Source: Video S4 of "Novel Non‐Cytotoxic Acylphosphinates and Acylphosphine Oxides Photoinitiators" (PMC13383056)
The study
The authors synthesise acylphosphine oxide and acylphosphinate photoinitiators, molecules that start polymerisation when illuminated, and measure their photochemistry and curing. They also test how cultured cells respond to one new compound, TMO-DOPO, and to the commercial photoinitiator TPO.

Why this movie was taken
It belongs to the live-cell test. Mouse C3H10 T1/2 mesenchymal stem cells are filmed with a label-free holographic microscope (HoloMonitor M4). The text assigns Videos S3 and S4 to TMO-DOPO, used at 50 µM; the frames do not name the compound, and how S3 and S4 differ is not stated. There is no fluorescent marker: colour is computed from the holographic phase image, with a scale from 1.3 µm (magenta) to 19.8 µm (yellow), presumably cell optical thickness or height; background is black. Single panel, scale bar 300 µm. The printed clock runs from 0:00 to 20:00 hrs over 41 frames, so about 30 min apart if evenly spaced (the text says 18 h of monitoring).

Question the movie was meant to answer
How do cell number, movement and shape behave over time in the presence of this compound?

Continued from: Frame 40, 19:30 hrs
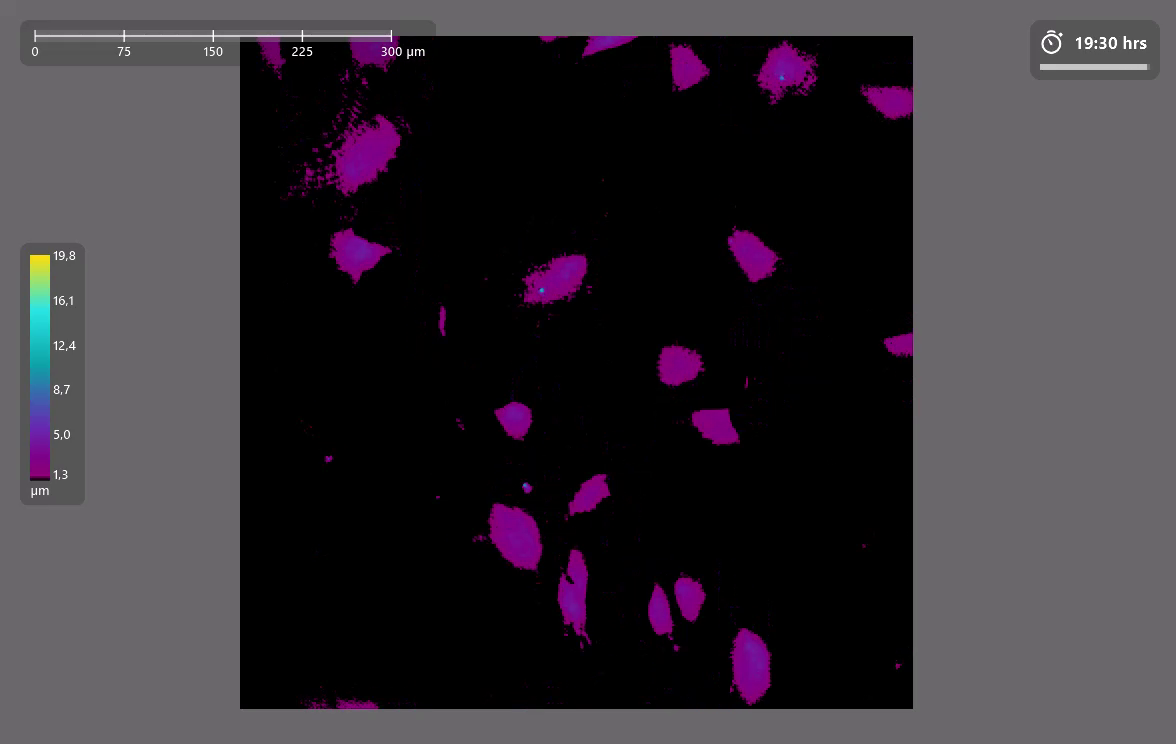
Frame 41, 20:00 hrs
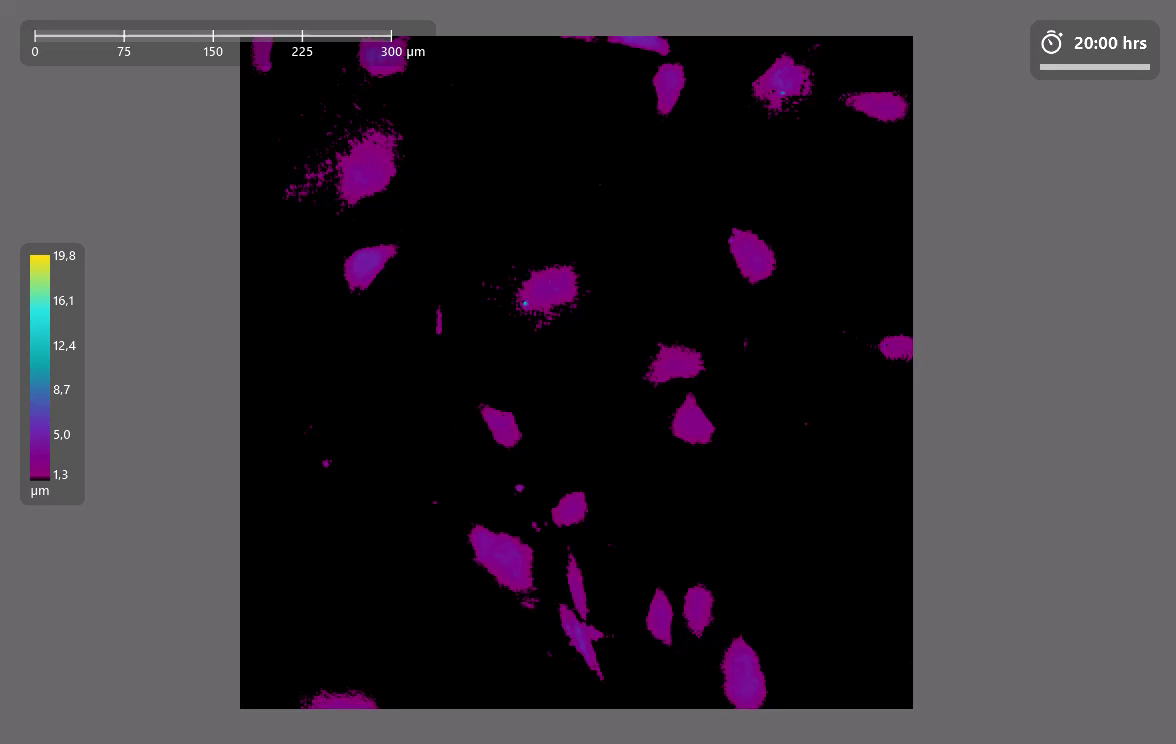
The cells end the movie flat, adherent and crawling, with none rounding up. The notched body resolves into two cells: a narrow spindle stays near its place, while a branched, slightly thicker cell slides about 20 µm beyond it, their tips almost touching. This confirms two touching or overlapping cells, with no sign of mitotic rounding.

The broad cell shifts about 20 µm and tapers but stays single, as does the earlier undivided oval at the lower edge. The detached speck loses most of its thickness, so it is probably debris or a shed fragment. The lower parallel pair separates slightly, while two cells further up extend toward each other and nearly meet, probably through ordinary protrusion and repolarisation.

Over 20 h, several rounded cells produced respreading daughters, migration persisted and no death was clearly seen. The compound therefore permits division and motility here. Two rounded cells never separated within the movie, which leaves failed cytokinesis possible. Without an untreated control, and with cells crossing the edges, neither slowed growth nor any rate can be judged.

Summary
C3H10 T1/2 cells live by gripping the dish. Actin-driven protrusion, adhesion turnover and actomyosin contraction, known from other work, probably drive the crawling and shape changes seen here. To divide, cells release most of their grip, round up, pinch in two and respread.

From 0:00 to about 5 h the sparse, flat cells crawled individually, stretched and dropped tails, and reversed direction without rounding. Rounding began in an edge cell at 5:00-5:30, which probably left two daughters by 6:30. A second edge cell formed a dumbbell at 7:30 and two bodies at 8:00. A lozenge-shaped cell beside it probably divided between 7:30 and 8:00, its two equal-sized daughters crawling apart by 9:30, and another edge cell probably divided between 8:30 and 11:00.

From 12:00 more cells rounded. Separated daughters followed by 13:30, 15:30, 16:30 and 18:30, usually flattening within about half an hour of pinching. Two cells rounded without visibly separating, one at 12:00-13:00 and one at 15:00-16:00. Migration continued to 20:00, when visible cells were flat and adherent.

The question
The movie answers this partly. Movement and shape are clear: cells stayed motile and mostly adherent throughout, repeatedly changing between spindles and polygons (0:00, 11:00, 20:00), the fastest covering about 40-50 µm in an hour or two. Division also continued: the dumbbell at 7:30, the doublet at 16:00 with separated daughters at 16:30, and the rounding at 17:30 with daughters at 18:30 show it best.

I saw no clear death, and companion movies show what it would look like. In Videos S1 and S2, probably the TPO condition although their frames name no compound, cells draw in within the first hour or so; most become small rounded bodies, about 5 µm thick or less in S2, and nearly all stay fixed in place to 20 h. Nothing here does that. In Video S3, the other TMO-DOPO movie according to the text, cells also keep crawling and rounding, and the field becomes more crowded.

Cell number is poorly answered. Whole cells went from about 14 to about 17, with a dip near 7:00, but cells moved and the field itself jumped by up to about 25 µm between frames, so edge traffic obscures births. Without an untreated movie, slowed growth cannot be judged, and the compound's identity rests on the paper's text.

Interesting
Two rounded cells respread as single broad cells (13:00, 16:00). The first stayed single for seven hours, the second for four, and each kept about two to three times the material (thickness summed over area) of a typical separated daughter. They might be binucleate after failed cytokinesis, have left mitosis undivided, or have rounded for another reason. Confidence in non-separation is fairly high; the cause is unknown. Live DNA and tubulin labels, filmed every few minutes beside vehicle controls, would distinguish these.

No cell rounded in the first four and a half hours, and most well-resolved divisions came after 12:00. Video S3 is similar: apart from one bright body present from the start, tall rounded bodies first appear at about 6:00. Cells might be recovering from handling or delayed in the cycle by the compound, but two small fields could differ by chance. Confidence in the delay is low to moderate, and in its cause low. A FUCCI cell-cycle reporter with vehicle controls, and filming from before addition, would test it.

Neighbours repeatedly met and parted (2:30-4:30, 17:30, 19:00), and daughters dispersed. Contact may trigger repolarisation, or junctions may be weak; random crawling could look similar. I am confident of the partings, not the mechanism. Cadherin imaging and comparison of cell turning with and without contact would help.

